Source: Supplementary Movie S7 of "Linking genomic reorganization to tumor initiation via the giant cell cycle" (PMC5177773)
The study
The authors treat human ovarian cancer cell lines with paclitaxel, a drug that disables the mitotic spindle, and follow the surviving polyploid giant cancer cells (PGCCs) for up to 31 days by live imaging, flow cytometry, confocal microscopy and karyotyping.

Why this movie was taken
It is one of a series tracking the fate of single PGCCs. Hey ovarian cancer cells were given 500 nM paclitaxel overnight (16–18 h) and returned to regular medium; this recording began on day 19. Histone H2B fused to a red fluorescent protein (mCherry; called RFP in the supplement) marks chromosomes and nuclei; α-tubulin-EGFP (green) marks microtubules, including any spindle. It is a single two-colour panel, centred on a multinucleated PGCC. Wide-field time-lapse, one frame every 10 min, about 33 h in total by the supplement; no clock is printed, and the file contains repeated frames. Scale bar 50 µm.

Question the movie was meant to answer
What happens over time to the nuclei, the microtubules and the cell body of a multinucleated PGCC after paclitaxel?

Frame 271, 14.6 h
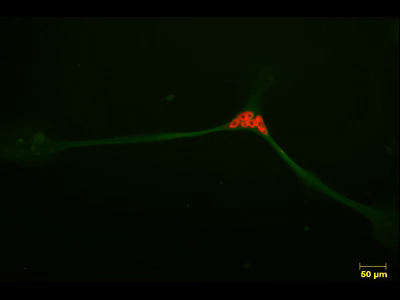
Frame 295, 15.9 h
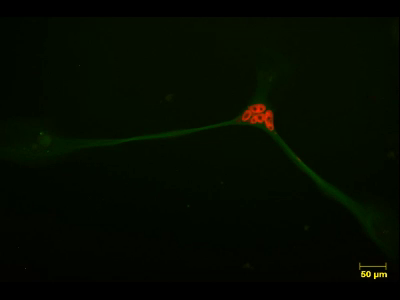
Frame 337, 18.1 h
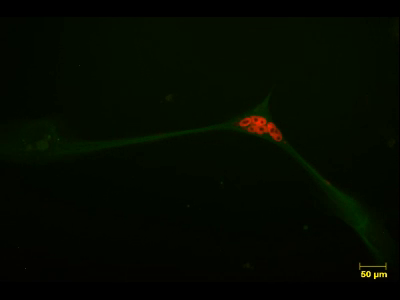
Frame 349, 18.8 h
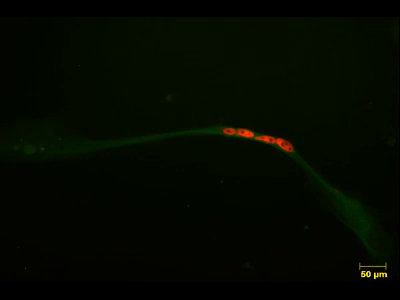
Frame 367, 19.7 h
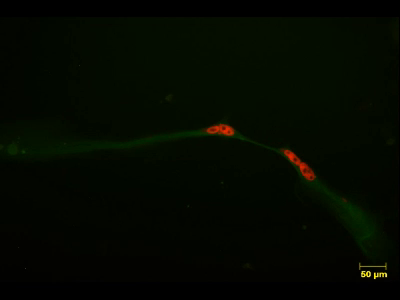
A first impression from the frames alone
Failure of the side anchor immediately precedes alignment and splitting of the nuclei. Seen: the third arm narrows and recoils at about 18.1 h, the body collapses onto the line between the two remaining anchors by 18.8 h, and the nuclei part within the next hour after many hours as a compact cluster. Inference: three-way anchorage may hold the nuclei together, and the change to two opposed anchors may convert the same traction into a splitting force. Anchor number would then act as a mechanical switch for cytofission. The order is seen only once.

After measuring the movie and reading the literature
Giant cell splits after its side arm retracts
In one drug-surviving giant cancer cell, the last side arm pulled in and within about an hour the clump of nuclei flattened and was drawn into two groups; whether losing the arm caused the split cannot be told from this one cell.

What could not be tested comes first: whether the side arm's loss caused this cell to split. That needs arm cutting or many cells, and the record holds one split in one cell, with no repeat in five other movies.

A giant ovarian cancer cell that survived paclitaxel lies between two long processes, with shorter arms above. Its cluster of nuclei is finally drawn out and shared between two cells without a visible spindle.

The order of events is real. The last upper arm's tip withdraws over about four images, the cluster flattens from 18 to 11 px in one image, and a gap between two nuclear groups opens within the next two, reaching 88 px soon after. A static speck shows that the field did not move. The paper's figure puts the 103 distinct images 15 min apart, so the arm is lost at about 14 h, not 18 h; the legend's 33 h does not fit.

Parts of the description fail. The body covers only about a quarter of the distance to the line between its ends and stays bent by about 140 degrees. A stub of the arm remains above the left-hand nuclei while the right-hand group moves away. Thinning of the arm was no warning: it had been as thin twice before.

For hours beforehand, microtubule signal shifts from the middle of both processes to their ends, so the cell was becoming two-ended well before the arm failed. Against this as the timer, the shift had nearly levelled off in the last hour. Nor did the cluster stretch beyond its earlier range before the arm withdrew, and the left end moved outward only with or after release. Those measurements favour the arm.

An earlier moment helps. At frame 63 the nuclei were equally flat and the cell similarly bent, an upper arm was attached, and no split followed. Alignment alone is insufficient, but the ends were not yet filled, so arm and polarisation cannot be separated. In S3A several arms vanish and the mother's remaining nuclei stay together, a weak control.

The paper reports the split and pictures its late stages, but the passages and Figure 2f omit the arm. The nearest known case is osteoclasts whose compartments crawl apart on a thin bridge. I call this a new case of a known kind: traction-driven cytofission with the arm as a late step or by-product, 0.5; the arm as the switch, 0.35.

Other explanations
1. Anchor-number switch (reader's idea), about 0.35. For: tight order (1 of 1); outward motion of both sides follows release; at frame 63 the cluster was as flat (49.9 x 10.2 px) as at 345, with a similar kink (142-146 degrees at neighbouring sampled frames, versus 140), an upper arm still attached, and it did not split. Against: at frame 63 the ends were not yet filled, so arm and polarisation are confounded; a stub persists; the body stays bent; 0 repeats in 5 movies. The earlier loss of an upper-left arm (about 4-4.5 h) gave no split, but left three anchors, so it does not test three-to-two.
2. Coincidence, about 0.1: arms come and go; of two upper-arm losses in this movie, 1 was followed by a split.
3. Spindle division or nuclear fission, about 0.03: separate nuclei are visible from the first frame, no spindle seen.
4. Drift, splice or focus artefact, about 0.02.

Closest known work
Nearest: PMC3349023 (opened in passages): multinucleated osteoclasts form motile compartments that migrate apart on a thin tube, up to 150 µm, which often breaks to give two multinucleated cells. Same kind of event; other cell type; no arm-release step in what I read. Left as new: only the order 'last side arm retracts, then the nuclei part' in one PGCC.
PMC5177773 (source, opened in passages): same cell and same split; nothing found on the side arm.
PMC2645504 (opened in passages): models cytofission and cites Dictyostelium 'cytokinesis C', several leading edges tearing a cell apart outside the cell cycle. Same principle; no anchor-number test in passages read.
PMC7938889 (opened in passages): osteoclast fission in vivo, and in vitro into two large daughters with a retraction nanotube.
PMC11394378 (opened for search words): amitosis review; only references returned.
PMC7349700 (abstract only): unilateral furrows in multinucleate Dictyostelium; furrow and aster based.

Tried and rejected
Drift, splicing or repeated frames as the cause of the collapse: rejected. Collapse onto the chord: measured and rejected. Arm thinning and cluster lengthening as early warnings: both lie within their earlier ranges, so withdrawn. Splitting along the earlier cleft beside the right-hand nucleus (153-261): not what happens; at 351-357 the gap lies further left. Segmented nuclear area at separation is 202 px left, 266 px right, so unequal; nuclei per side not reliably countable. Repeat in S3A, S6A, S10-S12: none. Process widths gave no clean relaxation test.

